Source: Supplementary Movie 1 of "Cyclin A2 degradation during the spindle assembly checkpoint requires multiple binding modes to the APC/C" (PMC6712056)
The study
The authors ask which short sequence motifs in human cyclin A2 control its recognition by the ubiquitin ligase APC/C, using biochemistry, cryo-EM and live imaging of cells expressing normal or mutated cyclin A2.

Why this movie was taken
It is the wild-type reference for comparison with a motif mutant (Movie 2). HEK293 FlpIn-TRex cells carry doxycycline-induced eGFP-tagged wild-type cyclin A2, at about the endogenous level. Cells were synchronised with thymidine and released; the mitosis is described as unperturbed (no checkpoint drug). Green: eGFP-cyclin A2. Magenta: DNA (SiR-DNA). Grey: bright field. Single panel, confocal microscope, 40x water lens. The printed clock is hh:mm, from -00:15 to 00:51; 23 frames, so about 3 min apart if evenly spaced. Time zero is probably nuclear envelope breakdown, the reference point in the paper's plots, but this is not stated for the movie. No scale bar is visible in the frames seen.

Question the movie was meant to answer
How does the eGFP-cyclin A2 signal behave over time in a cell going through mitosis, relative to what its chromosomes are doing?

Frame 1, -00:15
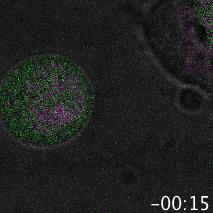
Cyclin A2 is the regulatory subunit that activates Cdk2 and Cdk1, helping the cell through S phase and into mitosis. It must then be destroyed. In other human cells, the ubiquitin ligase APC/C, with its co-activator Cdc20, marks cyclin A2 for the proteasome from about nuclear envelope breakdown, even while the spindle checkpoint still protects cyclin B1 and securin. How the APC/C recognises cyclin A2 this early is the question, and this wild-type cell sets the reference against which a motif mutant will be judged. Because the eGFP is fused to the cyclin, its loss would report destruction, though falling synthesis, bleaching or focus drift could also lower it.

Here the cell still holds plentiful cyclin A2 in both compartments. It is already rounded, and eGFP fills the cytoplasm and the broad SiR-DNA territory to about the same level, slightly higher over the DNA. That territory is uneven, denser on one side, with no metaphase plate. This fits late G2 or prophase, with condensation perhaps beginning, but the noise hides individual chromosomes and the nuclear envelope. In other human cells, cyclin A2 is only nuclear until the S/G2 border and then also appears in the cytoplasm (PMC7812317), so the strong cytoplasmic signal probably reflects that late pool; an already permeable envelope cannot be excluded from this frame alone. A cell nearby shows DNA with little eGFP, and another at the field's edge carries eGFP.

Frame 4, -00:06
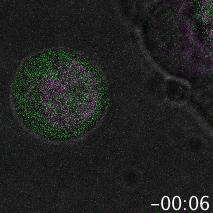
The cell appears to be moving through prophase with its cyclin A2 stock still intact: eGFP stays strong around the DNA, with no clear drop over these nine minutes. That fits an APC/C that is not yet degrading cyclin A2 faster than it is made, while cyclin A2-Cdk activity probably helps drive mitotic entry.

The chromatin now occupies a more clearly outlined, off-centre territory, with SiR-DNA patches along its rim and DNA-poor gaps inside. Condensing chromosomes often lie against the nuclear envelope in prophase, so this pattern fits early condensation, although the noise and shifts in focal plane or nuclear orientation could contribute. The dense patch noted earlier changes position between time points, so it is not a fixed asymmetry.

The compact outline makes an intact envelope more likely than before, but does not prove it. Cyclin A2 is also present within the DNA territory, so both nuclear and cytoplasmic pools probably persist. No metaphase plate has formed.

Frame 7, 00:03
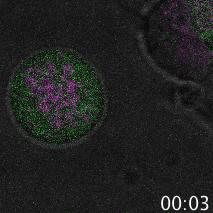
The nuclear envelope breaks down between 00:00 and 00:03, and the cell passes from prophase into prometaphase with its cyclin A2 released into one shared compartment. The eGFP itself reports this. At 00:00 it is concentrated over the chromatin, roughly one and a half times the cytoplasmic level and more than at -00:06; by 00:03 that difference has gone, because the DNA territory has lost signal while the cytoplasm has gained it. A short nuclear build-up followed by mixing is what a cyclin imported just before breakdown and then freed would show.

The chromosomes change in step. At -00:03 the chromatin still kept a closed, rim-rich outline; it had loosened by 00:00, and by 00:03 compact, blocky SiR-DNA clumps lie apart with eGFP between them. The envelope is unlabelled, but both signals support reading time zero as the last time point before its breakdown. In other cells, Cdk1 and partner kinases disassemble lamins and pores, and microtubules then reach the kinetochores; such capture probably begins to gather these chromosomes, which form no plate yet.

Cyclin A2 remains abundant throughout the cell. The whole-cell eGFP is at most about a tenth lower than at -00:06, too small a change to count as proteolysis. If APC/C-Cdc20 has started on cyclin A2, it has removed only a modest share so far.

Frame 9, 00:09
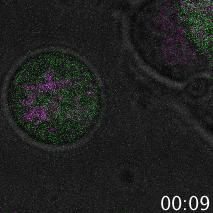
Cyclin A2 now seems to be falling while the chromosomes are still far from aligned. The eGFP signal is a little weaker at 00:06 and weaker again at 00:09, throughout the cytoplasm rather than in one region. A neighbouring cell at the field's edge keeps a strong signal, which argues against general bleaching, though focus or cell movement could still contribute. Early APC/C-Cdc20-driven proteolysis is the likely cause, and much cyclin A2 remains.

The cell is in prometaphase. Its SiR-DNA clumps have moved from a central cluster into separate groups, some near the cortex, with no plate. Microtubule motors are probably pulling and pushing chromosomes as kinetochores make and lose attachments, but rotation or a different optical section could also explain part of the rearrangement. With so many chromosomes unaligned, the spindle checkpoint is probably active; in other cells, cyclin A2 escapes it by binding Cdc20 in competition with checkpoint proteins and by using Cks to reach the APC/C.

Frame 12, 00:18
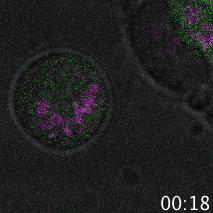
Cyclin A2 is being destroyed during prometaphase, well before the chromosomes align. The eGFP signal dims progressively at 00:12, 00:15 and 00:18, leaving a weak, even haze through the cytoplasm. SiR-DNA stays strong in this cell and the neighbour keeps bright eGFP, so loss of focus or general bleaching is a poor explanation, and APC/C-Cdc20-driven proteolysis becomes more convincing. The even loss fits a diffusible pool, though local destruction with rapid mixing would look the same.

The chromosomes keep regrouping: a broad cluster with a detached clump at 00:12 gives way to a bent band with outliers, then an open arc of clumps by 00:18. This may be an oblique cut through a prometaphase ring around the forming spindle, but rotation could contribute. With no plate, the checkpoint is probably still on. In other cells, cyclin A-Cdk1 keeps kinetochore-microtubule attachments unstable, allowing error correction; its fall here would probably let correct attachments stabilise.

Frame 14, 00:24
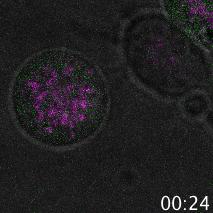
Cyclin A2 is nearing depletion. Only a faint eGFP haze remains in the cytoplasm, about a sixth of the level before the fall began and slightly weaker than at 00:18, so most of the loss came earlier, while the chromosomes were clearly unaligned. The small further drop may mean the APC/C is running short of substrate, though noise and autofluorescence make the remaining amount uncertain.

The neighbour is now a weaker control: its eGFP also dims over this interval. Its clumped DNA suggests that it may be in mitosis and degrading cyclin A2 too, but a shift in position or focus, or some bleaching, could contribute.

The chromosomes lie in a broad, clumpy band at 00:21, then appear by 00:24 as many separate clumps across a wide, nearly round, centred disc with no outliers near the cortex. So abrupt a change probably reflects rotation of the spindle or cell. A disc seen face-on is what a metaphase plate looks like when the spindle points along the line of sight, but a late prometaphase array would look much the same. Alignment, and so whether the checkpoint is satisfied, cannot be judged from this view.

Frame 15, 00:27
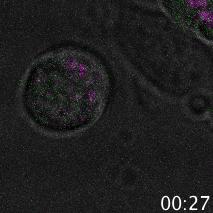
This time point samples a different slice of the cell, so its stage cannot be read from the chromosomes. Most of the SiR-DNA seen at 00:24 is missing, leaving a few clumps toward one side. A cell cannot lose its chromosomes in three minutes, so most of them must lie outside the optical section. The cell's smaller, thicker-edged bright-field outline and the changed outline of the cell beside it point to a focus shift, perhaps with some movement or rotation of the cell.

If the disc at 00:24 was a metaphase plate seen face-on, a section just off it would catch only the few chromosomes at its edge, and chromatids leaving the plane toward poles above and below would look similar. Early anaphase along the line of sight is therefore possible, and so is a late prometaphase cell that has shifted. The narrower outline could be a cut nearer the top of a round cell or a cell starting to lengthen along the spindle.

Cyclin A2 stays very low, with only a faint eGFP haze; because the section has moved, the slight further dimming is not safe evidence of more proteolysis. The earlier decline, seen while SiR-DNA was strong, still supports prometaphase destruction.

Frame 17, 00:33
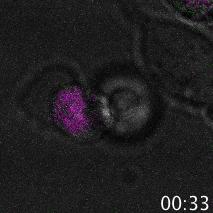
The cell is dividing, with cyclin A2 already almost gone. One round cell becomes two overlapping lobes of similar size by 00:30, then two rounded bodies pressed together by 00:33. Each lobe is about three-quarters as wide as the parent, close to the 0.79 expected when a sphere splits into equal halves, which fits cleavage. No loose cell was nearby beforehand, so one drifting in is unlikely, and it would not explain why the first cell shrank.

The chromatin is harder to follow. At 00:30 a soft SiR-DNA mass lies within one lobe and two sharper clumps lie near the junction with the other; these may belong to two separating sets at different depths, or to lagging parts of one. By 00:33 one daughter holds a single compact, bright mass; its blurred partner shows none in this section, probably because its chromatin lies at another depth. I therefore infer anaphase from the split cell body and cannot assess segregation. The two lobes overlap in the line of sight, so the spindle was probably tilted steeply, which fits the disc at 00:24 being a metaphase plate seen face-on.

The eGFP is now close to background, although focus weakens this reading; the main loss came earlier, in prometaphase. In other cells, APC/C-Cdc20 destroys securin and cyclin B1 once the checkpoint is satisfied, releasing separase and lowering Cdk1 activity so the furrow can form.

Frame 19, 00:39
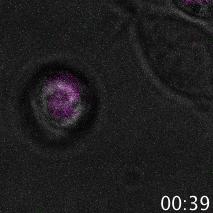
The cell is probably completing division with cyclin A2 still absent. Two bodies remain pressed together at 00:36, but by 00:39 only one round body is visible, and it holds the SiR-DNA mass. A daughter cannot be reabsorbed so cleanly in three minutes without leaving one larger cell with two DNA sets. The second body has therefore probably rolled over the first, perhaps still joined by a midbody: the blurred, thick-rimmed bright-field profile it had now overlies the DNA. It could instead have drifted away, which would weaken my reading of it as a sister; its DNA was never clearly seen.

The visible chromatin becomes softer and dimmer, which fits telophase decondensation, but defocus would look similar, and nuclear envelope reformation cannot be judged.

The eGFP shows no recovery. In other cells, APC/C-Cdh1 takes over from APC/C-Cdc20 at mitotic exit and, with low cyclin A2 transcription, keeps cyclin A2 scarce into G1.

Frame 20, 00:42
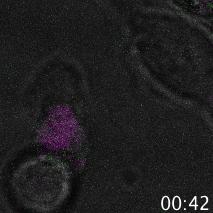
Cyclin A2 stays near background as the cell probably leaves mitosis. The SiR-DNA is now one broad, smooth, tapered mass with no separate clumps, which fits telophase or early G1 decondensation, though defocus blurs it too. A faint, low-contrast outline lies beyond this mass, on the side away from the round body, much as one did at 00:33. It is probably out-of-focus cytoplasm or a bleb of the DNA-bearing cell, perhaps one starting to spread.

The thick-rimmed round body has separated from the DNA and now lies beside it, so at 00:39 it was indeed overlying the DNA-bearing cell. It still touches that cell and remains about the size expected of a daughter, so it is best read as the sister, which the two-body stage produced and which sits at a different height in the dish. The pair shifts readily because rounded daughters hold the substrate only weakly. The sister shows no DNA of its own in this section, so its chromatin set is still unseen. A small SiR-DNA patch nearby could be part of it or another nucleus, so segregation remains unproven.

Sparse eGFP specks around the DNA and the round body are too weak to show cyclin A2 returning.

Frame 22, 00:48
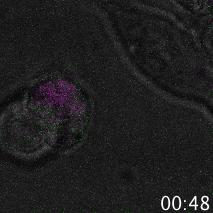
Cyclin A2 stays near background as the cell moves on from mitosis. Faint eGFP grain around the DNA is no stronger than before, so synthesis has not visibly outpaced destruction. That fits a persistently active APC/C, probably now with Cdh1, though so low a signal cannot separate continued proteolysis from absent synthesis.

The cell's chromatin remains one soft mass without distinct clumps: rounded at 00:45, then a cap against one side of a round outline at 00:48, with a weaker extension along that side. Decondensation into a new nucleus is plausible, but rotation or a different optical section could also reshape it.

The outline around the DNA is still round, so the cell has not visibly flattened. The thick-rimmed sister presses against and partly overlaps this cell again, so the two stay attached, yet it shows no convincing DNA in these sections. The faint outline seen at 00:33 and 00:42 appears again at 00:45, still on the side of the DNA-bearing cell away from the sister, and is not distinct at 00:48. Keeping that position while the pair turns suggests that it belongs to the DNA-bearing cell, as a bleb or out-of-focus cytoplasm. Two separate daughter nuclei are still not demonstrated.

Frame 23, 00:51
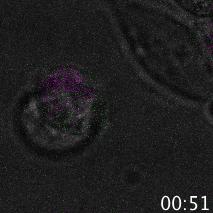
Cyclin A2 remains near background at the end of the recording, so the cell shows no convincing recovery after the prometaphase loss. The scattered eGFP grain around the DNA-bearing cell is no stronger than the earlier flicker. Continued APC/C activity, probably with Cdh1, and little new synthesis would both keep it low.

The chromatin is dimmer and spread into an uneven arc, with weak SiR-DNA reaching into the area where the two bodies now overlap. Decondensation in an early G1 nucleus could contribute, but a change this fast, together with a shifted bright-field outline, more likely reflects rolling or a different optical section. The weak inner signal does not establish a second nucleus.

The two attached, similar-sized bodies make division well supported, but two separating chromatin sets were never clearly resolved, so anaphase itself can only be bracketed between the disc at 00:24 and the two lobes at 00:30. The firmest result is the order: cyclin A2 mixes through the cell at envelope breakdown, then falls while chromosomes still appear unaligned, and is nearly gone before the cell divides. That is the reference for the mutant.

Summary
Cyclin A2 activates Cdk2 and Cdk1 as cells enter mitosis, then is marked by the APC/C for proteasomal destruction. Here, a rounded cell held abundant eGFP-cyclin A2 in cytoplasm and nucleus from -00:15 to -00:03 while its chromatin probably condensed in prophase. At 00:00 the cyclin was concentrated over the chromatin; by 00:03 it had mixed through the cell and the closed chromatin outline had broken into clumps, fitting nuclear envelope breakdown. The cytoplasmic signal then fell to about four-fifths by 00:06, half by 00:12, a quarter by 00:18 and a sixth by 00:24, halving roughly every eight minutes, while chromosomes shifted between clusters, bands and arcs. In other cells, APC/C-Cdc20 does this despite an active spindle checkpoint, because cyclin A2 competes with the checkpoint protein BubR1 for recognition (PMC7271329) and uses Cks to reach the APC/C. A face-on disc of chromosomes at 00:24, possibly a metaphase plate, was followed by two equal lobes at 00:30 and a compact, then smoother, chromatin mass, so the cell divided, although two separating DNA sets were never clearly resolved. Cyclin A2 showed no convincing recovery by 00:51.

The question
The movie answers most of this. Cyclin A2 stays high until envelope breakdown (00:00 to 00:03), then falls throughout the cell from 00:06 while chromosomes look unaligned. The frames from 00:09 to 00:18 show this best: SiR-DNA remains strong and the neighbour still carries bright eGFP, arguing against defocus or general bleaching. By 00:24 little remains, and the cell body splits after this loss. The onset is known only to within about one time point, because nuclear cyclin A2 is redistributing as the loss begins. Metaphase cannot be timed, since the chromosomes are seen end-on, and anaphase can only be bracketed between 00:24 and 00:30. The movie shows loss of signal; attributing it to APC/C, or to any motif, needs the mutant and inhibitor controls.

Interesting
First, at 00:00 cyclin A2 is briefly about one and a half times as strong over the chromatin as in the cytoplasm, having been nearly even before, and is even again by 00:03. It may be imported into the nucleus just before the envelope opens, perhaps to raise Cdk activity there. Confidence in the redistribution is fairly high, since the cells in Movies 2 and 3 show the same rise and collapse; its role is a guess. An envelope marker with faster imaging, and import-blocked cyclin A2, would test it.

Second, the edge neighbour keeps strong eGFP through 00:18 but is dim with clumped DNA at 00:27. Its loss may follow its own mitotic clock. Confidence is low to moderate, as it moves and is cropped. Many cells, each aligned to envelope breakdown, would test this.

Third, chromosome clumps lie widely apart, some near the cortex, at 00:09. This could be slow congression, perhaps worsened by SiR-DNA or HEK293 aneuploidy, or an oblique section. Confidence is low. Z-stacks with spindle and kinetochore markers, with and without dye, would distinguish these.

